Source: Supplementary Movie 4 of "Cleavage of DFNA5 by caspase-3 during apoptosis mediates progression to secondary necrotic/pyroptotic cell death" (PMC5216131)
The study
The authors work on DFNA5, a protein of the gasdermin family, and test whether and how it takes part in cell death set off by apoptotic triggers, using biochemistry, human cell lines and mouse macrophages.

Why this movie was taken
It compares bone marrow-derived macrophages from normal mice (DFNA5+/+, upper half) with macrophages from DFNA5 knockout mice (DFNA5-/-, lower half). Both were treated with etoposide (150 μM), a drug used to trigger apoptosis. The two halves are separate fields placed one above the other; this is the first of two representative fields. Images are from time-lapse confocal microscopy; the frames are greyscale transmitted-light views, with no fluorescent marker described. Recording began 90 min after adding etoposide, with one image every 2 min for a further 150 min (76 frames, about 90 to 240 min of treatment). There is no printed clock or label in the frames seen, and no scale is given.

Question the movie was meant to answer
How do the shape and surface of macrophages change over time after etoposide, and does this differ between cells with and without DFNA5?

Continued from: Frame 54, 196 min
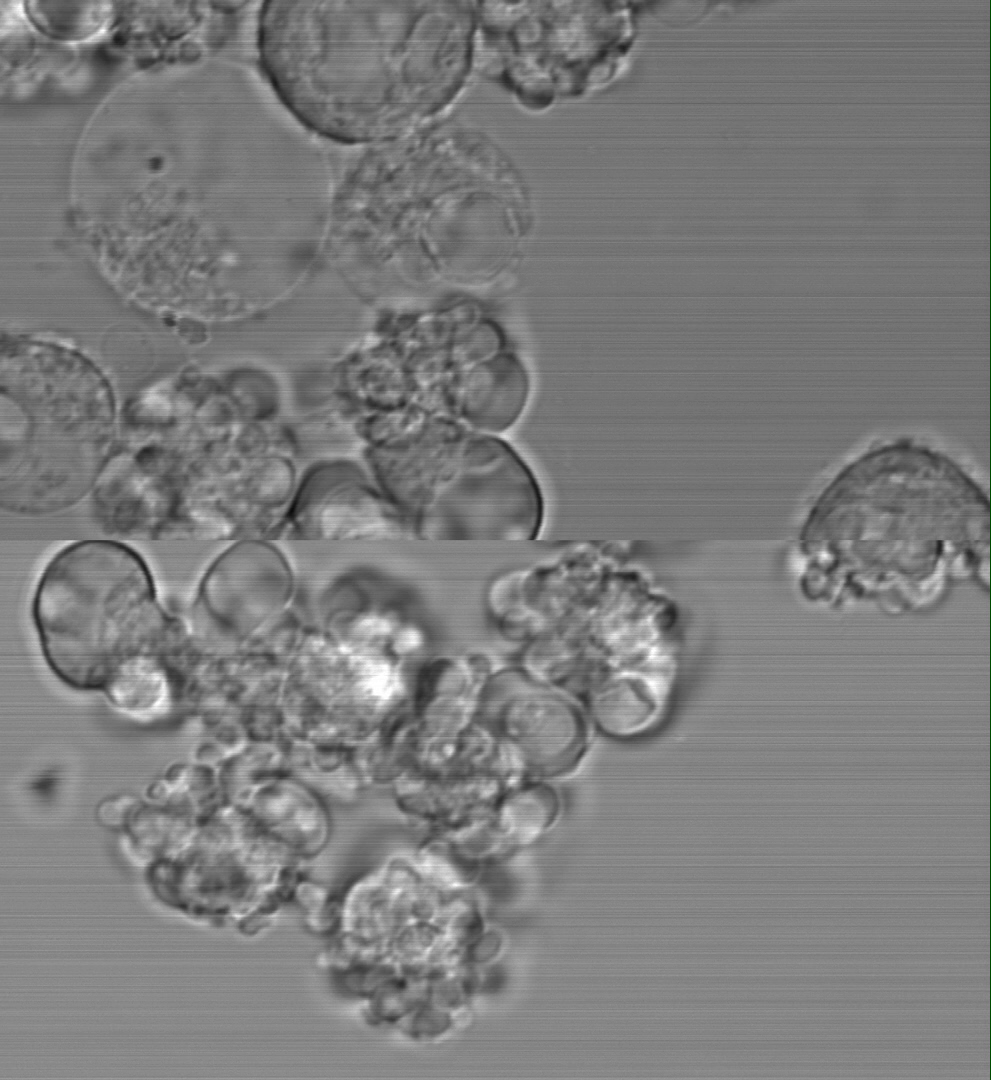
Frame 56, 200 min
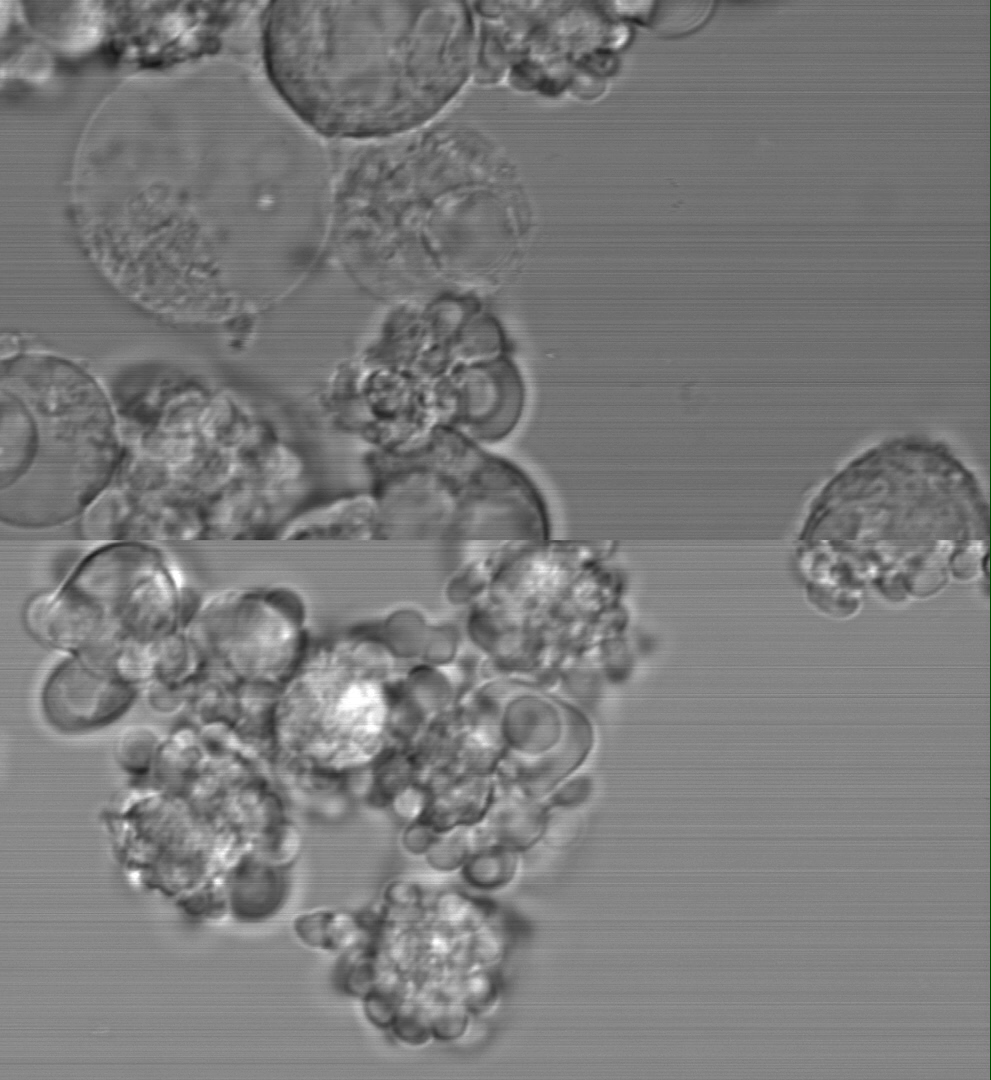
Most DFNA5-/- macrophages can still reshape themselves by pulling against their membranes, 110 minutes into the recording. The upper-left cell's oval lobe fills with granules and sprouts a second lobe by 198 min, and its neighbour's thin, pale lobe becomes smaller and granular by 200 min. Such reversals favour blebs refilled with cytoplasm over swelling. The upper-right cluster also loses its clear sphere by 198 min. The exception is the right-hand cell, whose pale envelope persists and becomes less round around a smaller, sharper inner body, so a local leak is still possible.

The DFNA5+/+ balloon keeps its size, but isolated specks in its clear part change position between frames while most granules stay massed on one side. If the specks lie inside, the lumen is probably dilute fluid. The central ghost is unchanged. The edge cell clears around a round, probably nuclear sphere by 200 min, which suggests water entry, but its margin is crisp again, so the softening at 196 min was probably focus.

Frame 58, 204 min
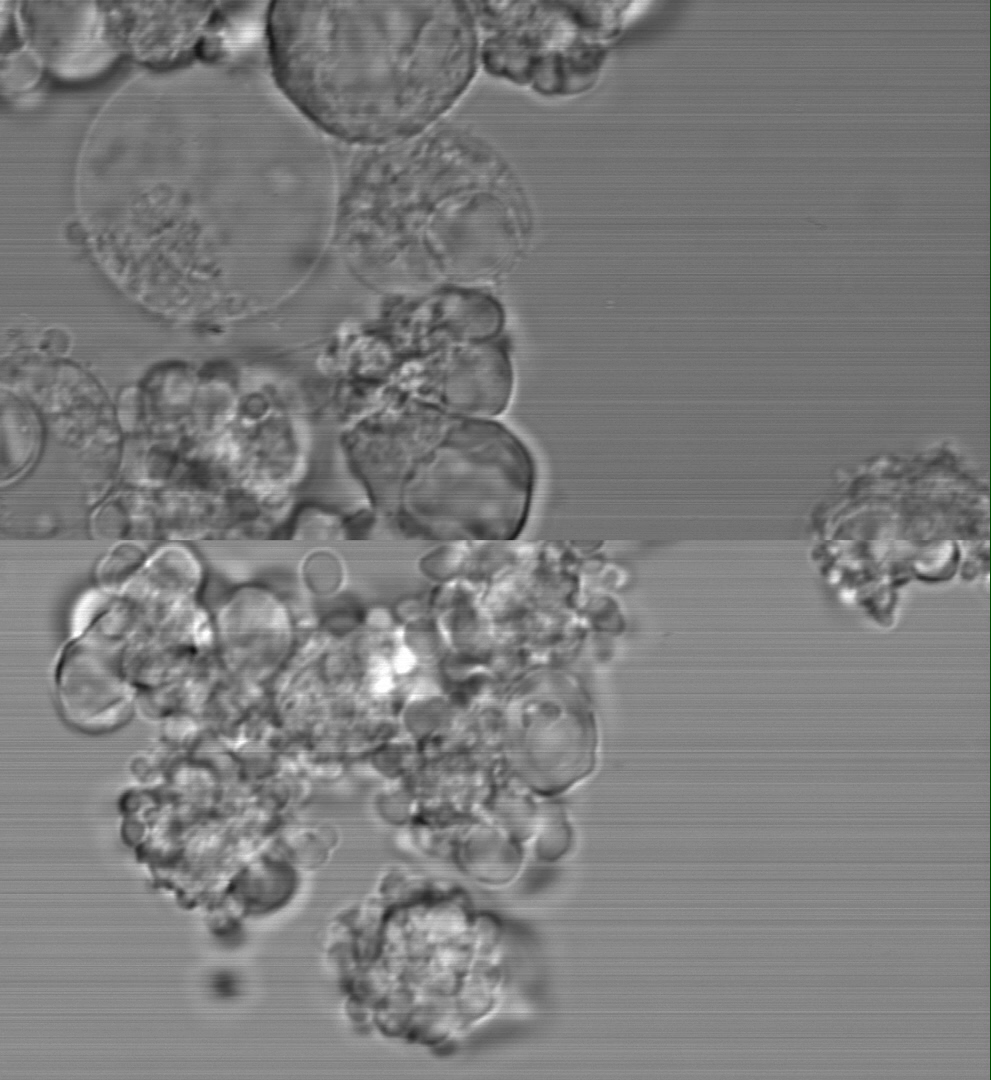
The second DFNA5+/+ macrophage, the one at the edge, probably loses its membrane barrier. Its margin, crisp at 200 min, is softer by 202 min and only a faint, thin wall by 204 min, around scattered granules and cleared cytoplasm. The granules and round, probably nuclear sphere stay sharp, so defocus is unlikely to explain the loss. Escape and dilution of cytoplasmic protein through gasdermin-type pores would produce this, though without a dye it is not shown. Its nucleus has looked clear since 166 min, so nuclear swelling came well before this final failure.

Another DFNA5+/+ macrophage, at the opposite edge, stays a smooth dome through 202 min and crumples by 204 min, probably as its cortex contracts. Cells in one field thus remain at very different stages. The lower-right dome keeps its dark margin, and the older ghosts barely change.

The DFNA5-/- right-hand cell draws its pale envelope into a smaller, dark-rimmed lobe at 202 min, then re-expands it with its margin still distinct. This reversibility makes my suggested local leak less likely. Its neighbours continue blebbing without whole-cell ballooning.

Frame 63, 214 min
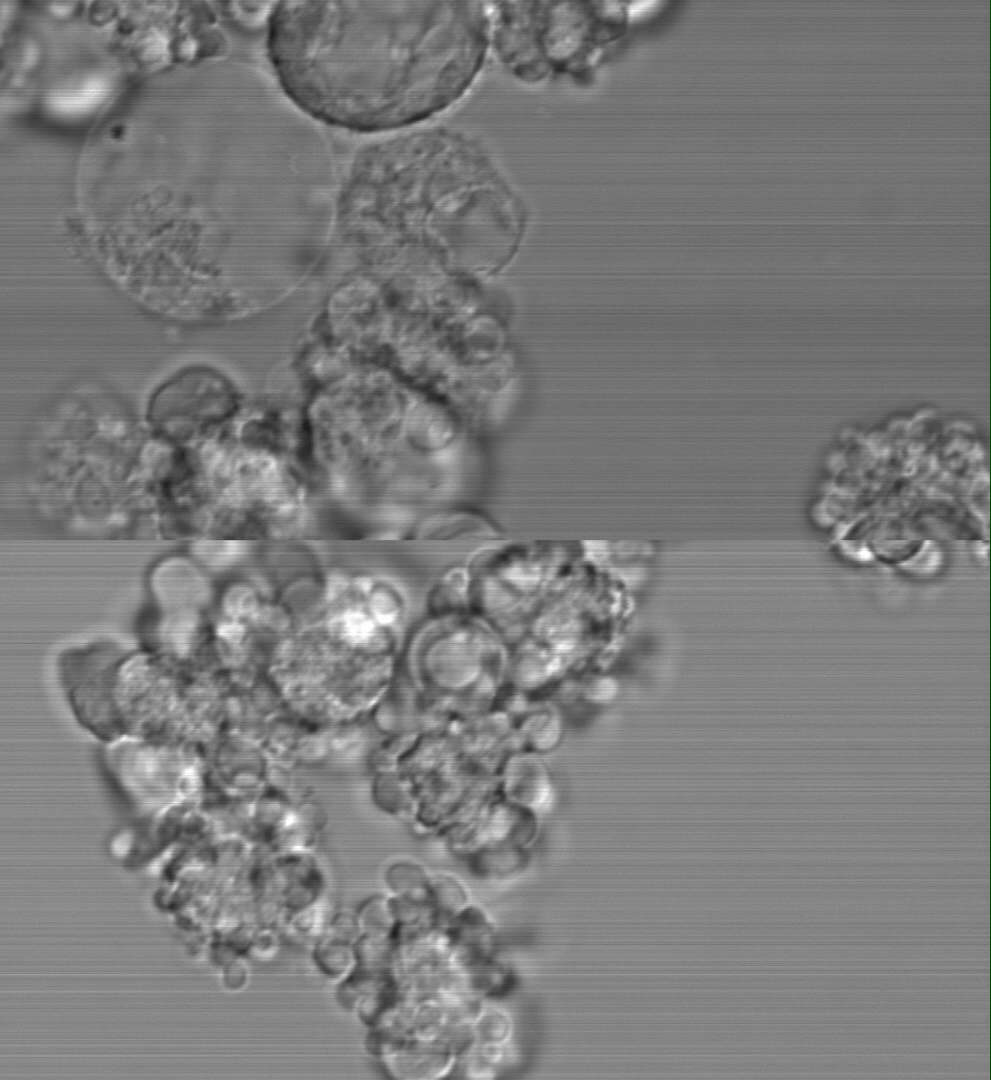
DFNA5-/- macrophages still drive repeated blebbing after nearly two hours of recording, so most probably keep a membrane that can hold pressure. The upper-left cell inflates its smooth lobe by 206-208 min, then shrinks it to a small, angular remnant by 214 min. The right-hand cell, which is the original central one, draws in its pale envelope from 208 to 212 min and shows a clear sphere with a round inner body again by 214 min. That is probably the same lobe contracting and refilling, which favours a bleb over a leak. The lowest cell elongates into a chain of lobes, and none balloons.

Among DFNA5+/+ cells, the lower-right dome develops a large, clear, thin-walled sphere with a few dense patches, sharpest at 208-210 min, while its own margin stays dark. The sphere resembles the swollen nuclei of the second and third cells, so this cell may be at the stage before barrier failure; it then blurs and turns granular by 214 min. Its upper neighbour also loses lobe contrast by 214 min, perhaps as its barrier fails, but both could simply be leaving focus. The balloon and central ghost keep nearly the same size, while the edge ghost loses its visible nuclear sphere and envelope, leaving a blurred granular patch; focus may hide the rest. The large upper cell remains smooth and dark-margined.

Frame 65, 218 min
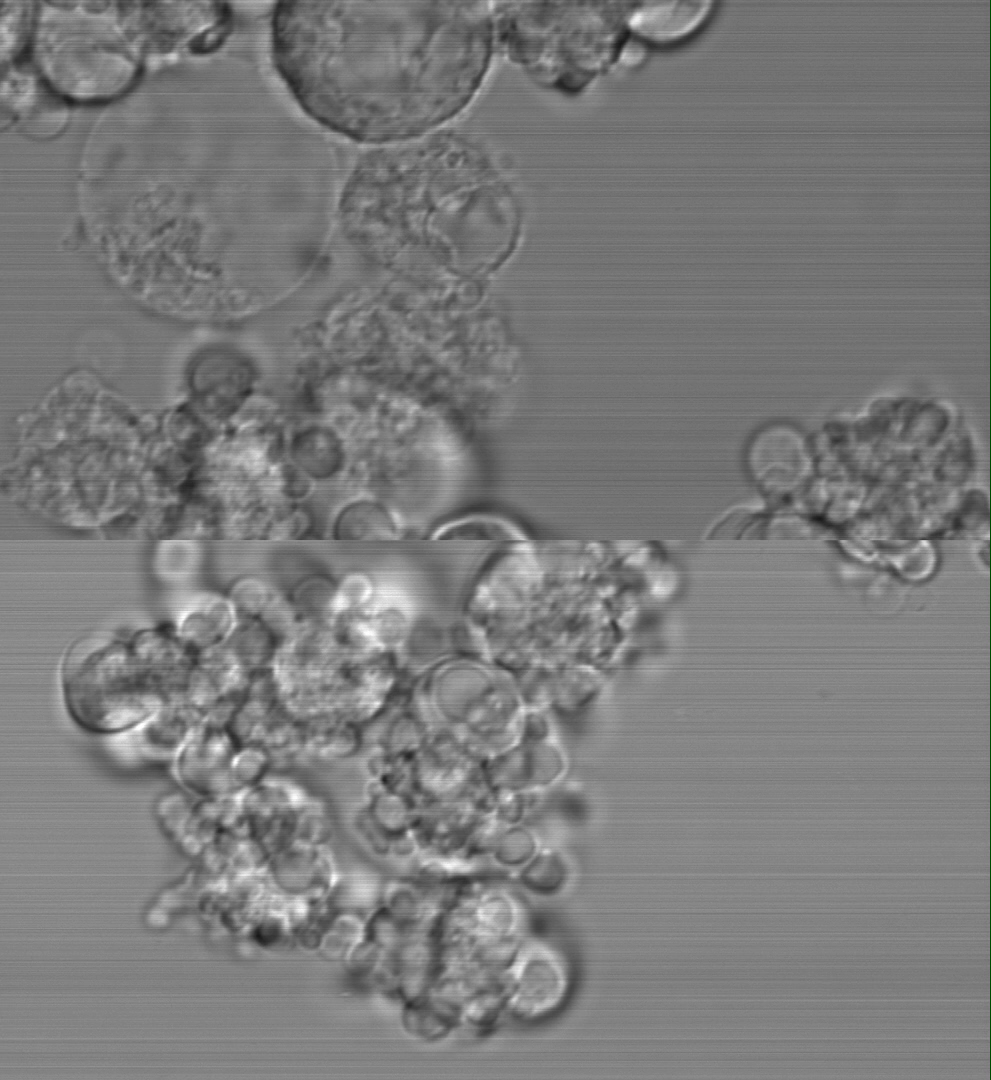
Another DFNA5+/+ macrophage has probably lost its membrane barrier. The cell above the lower-right dome still shows separate rounded lobes at 214 min, which become indistinct by 216 min and leave a low-contrast patch of dispersed granules by 218 min. The ghost touching it stays sharp, so defocus is now a weak explanation; leakage or dilution of cytoplasm would remove the contrast between lobes and medium. The blurred patch of the edge ghost becomes sharper but stays pale and granular, so focus did hide some of its detail. The DFNA5+/+ cell at the opposite edge pushes out a smooth lobe that becomes spherical, so it is still blebbing, and the balloon and central ghost hold their size.

DFNA5-/- cells keep exerting force: the upper-left one regrows a large, dark-margined lobe, and the lowest draws its chain into a compact cluster by 216 min. The sphere on the central cell widens slightly around a granular inner body, so local swelling is possible, but no whole knockout cell balloons.

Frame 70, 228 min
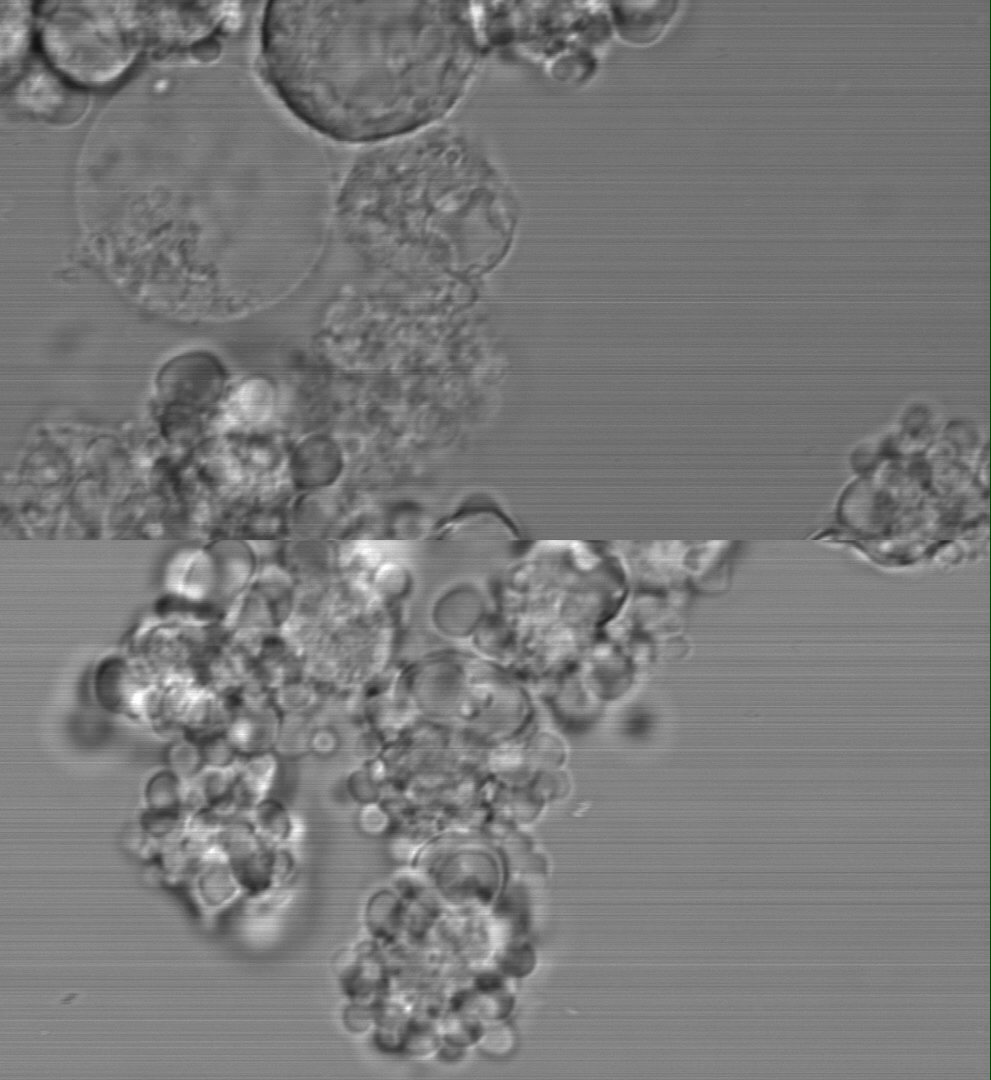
Two touching DFNA5+/+ cells have now probably both lost their membrane barriers, while most DFNA5-/- macrophages still move cytoplasm in and out of blebs. The lower-right DFNA5+/+ dome, a blurred granular cap until 220 min, is gone by 222 min, leaving pale granules continuous with the ghost above it. Abrupt leakage would explain this, and its clear nuclear sphere at 208-210 min fits the order seen in other cells, but the dome was already blurred, so movement out of focus remains possible. The lower-left DFNA5+/+ cell beside them stays refractile and blebbed. The balloon keeps its size, while the central ghost draws in a little further around a nuclear outline that has shrunk and folded. The DFNA5+/+ cell at the opposite edge replaces its smooth lobe with many small blebs, so it probably still contracts.

The lowest DFNA5-/- cell extends a clear, thin-walled lobe around an inner body at 222 min. The lobe elongates and folds by 226 min, and a smaller lobe sits nearer the central cell at 228 min, which favours a deformable bleb over fixed swelling. The central cell's pale envelope persists and broadens, so local water entry is plausible there, but its body stays dense and blebbed. Whole-cell ballooning without DFNA5 is still not seen.

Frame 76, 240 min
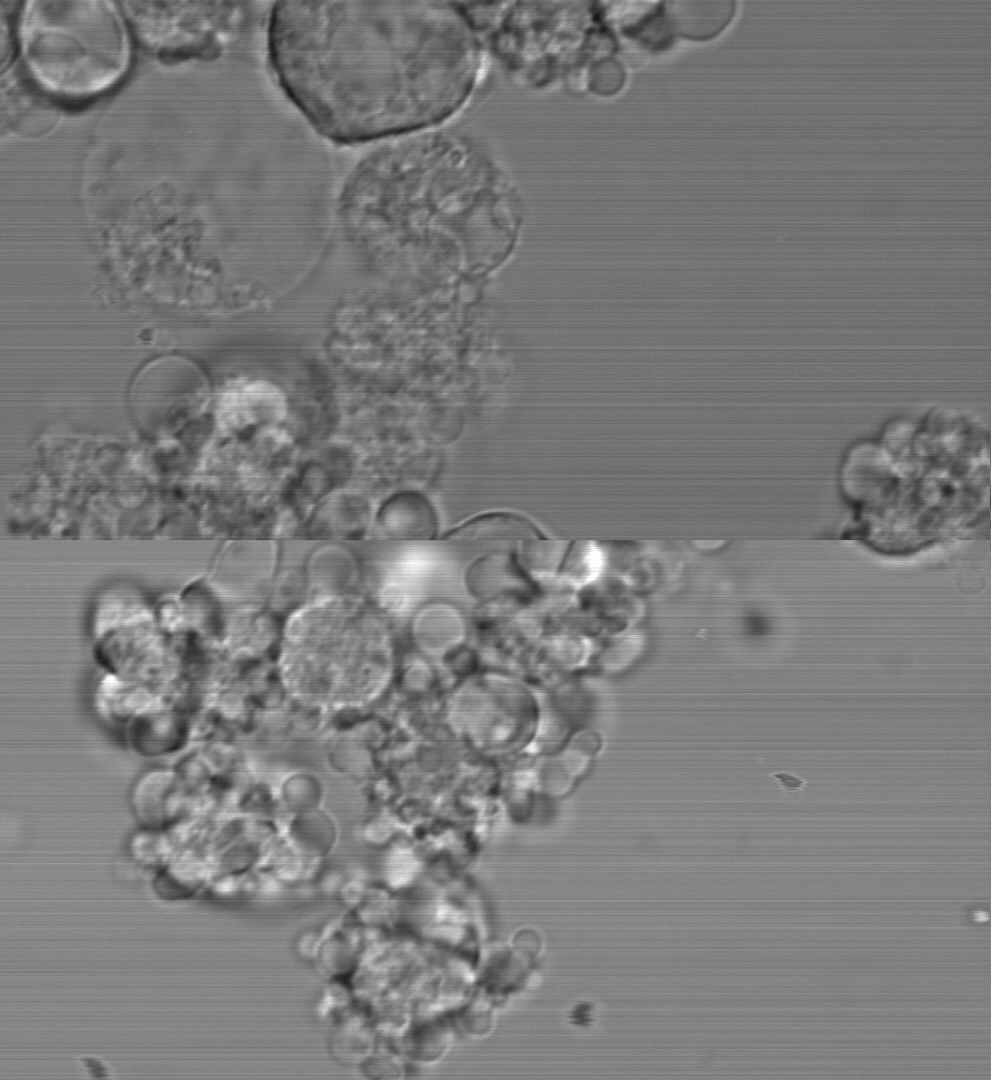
By the end, dying DFNA5+/+ macrophages include lysed ghosts and intact-looking cells, whereas DFNA5-/- macrophages are still mainly blebbed and fragmented. The balloon holds its size within a few percent, its wall fading. The central ghost is about 15% narrower than at 176 min and its nuclear outline is a small, folded remnant, as if its leaky membrane had settled onto the residual contents. A lower-left DFNA5+/+ cell replaces a dark lobe with a clear, thin-walled sphere by 236 min, perhaps local water entry, but its body stays refractile. The large upper cell keeps its dark margin but becomes angular by 240 min.

The lowest DFNA5-/- cell expands its lobe until 234 min, then draws it back, granular and narrower. The central cell's envelope contracts around its inner body, weakening my local water-entry reading. A round granular knockout body stays the same size, so its permeability is uncertain.

In other work, caspase-3 cleaves DFNA5 to free a pore-forming fragment (PMC6459836), and lowering DFNA5 reduces drug-induced necrosis in macrophages (PMC6797504). This field fits DFNA5 speeding lysis after apoptosis begins, though later knockout lysis remains possible.

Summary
Etoposide-induced DNA damage probably activates caspase-3 through mitochondria, driving cortical contraction and fragmentation. At 90 min, macrophages of both genotypes have smooth margins and visible nucleoli. Between about 112 and 160 min, they shrink, crumple and bleb at staggered times, so these early steps do not require DFNA5.

The populations then diverge. A DFNA5+/+ macrophage forms a broad, pale envelope at 164 min. A second shows a clear, probably nuclear sphere from 166 min but keeps a dark margin until about 200 min, losing it by 204 min. A third clears its nucleus at 172-174 min, becomes a thin-walled balloon by 182 min and widens until about 190 min. Two more become low-contrast granular remnants by 218-222 min. Cleaved DFNA5 probably opens membrane pores, admitting water and letting cytoplasm escape, until osmotic drive runs down.

DFNA5-/- macrophages mostly stay dense and keep extending and withdrawing blebs to 240 min, and one takes back a whole lobe, suggesting that many membranes still hold pressure. Some DFNA5+/+ cells also remain smooth or blebbed, so progression varies between cells.

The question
The movie answers the question partly: it shows the shape changes clearly, but supports the genotype difference in only one small field per genotype. Both genotypes go from smooth and rounded (90 min) to shrunken and blebbed (around 160 min). About five DFNA5+/+ cells then become pale ghosts or remnants with dispersed granules (164, 182, 204, 218 and 222 min), while no whole DFNA5-/- cell clearly balloons, although some blebs become pale. A second field from the same study shows the same contrast. This fits DFNA5 promoting lysis after apoptosis begins. Focus shifts and overlap make some cells uncertain, and no dye shows permeability. The movie cannot show DFNA5 cleavage or exclude later knockout lysis; in other cell systems, secondary necrosis can proceed without DFNA5 (PMC12697764).

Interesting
First, the nucleus probably swells and clears before the plasma membrane fails. The second cell's clear sphere precedes its loss of margin by nearly 40 min, the third's by about 8 min, and a cell in the second field shows the same order. Ion-permeable pores may open before large molecules can pass; in fibrosarcoma cells, DFNA5-dependent entry of small dextrans precedes nuclear dye staining (PMC8720079). I am confident of the order in these few cells, less of its cause; lamin and DNA imaging with dextrans of graded size would test it.

Second, ghosts differ. The balloon keeps nearly its size from about 190 to 240 min, with granules massed on one side, whereas the central ghost becomes about 15% narrower after 176 min and its nuclear outline kinks and then shrinks. The balloon may have pores but no large rupture, the central ghost both. In pyroptotic macrophages, loss of NINJ1 preserves a ballooned shape (PMC9754625). The sizes are clear, their explanation speculative; LDH release, NINJ1 loss and actin or vimentin labels would test it.

Third, the large upper DFNA5+/+ cell stays smooth-margined to 240 min beside lysed neighbours. It may not have crossed its mitochondrial threshold, or may differ in DFNA5 or membrane repair. Its survival beyond 240 min is unknown. Single-cell caspase-3 reporters with a permeability dye, followed by DFNA5 staining, could distinguish these.

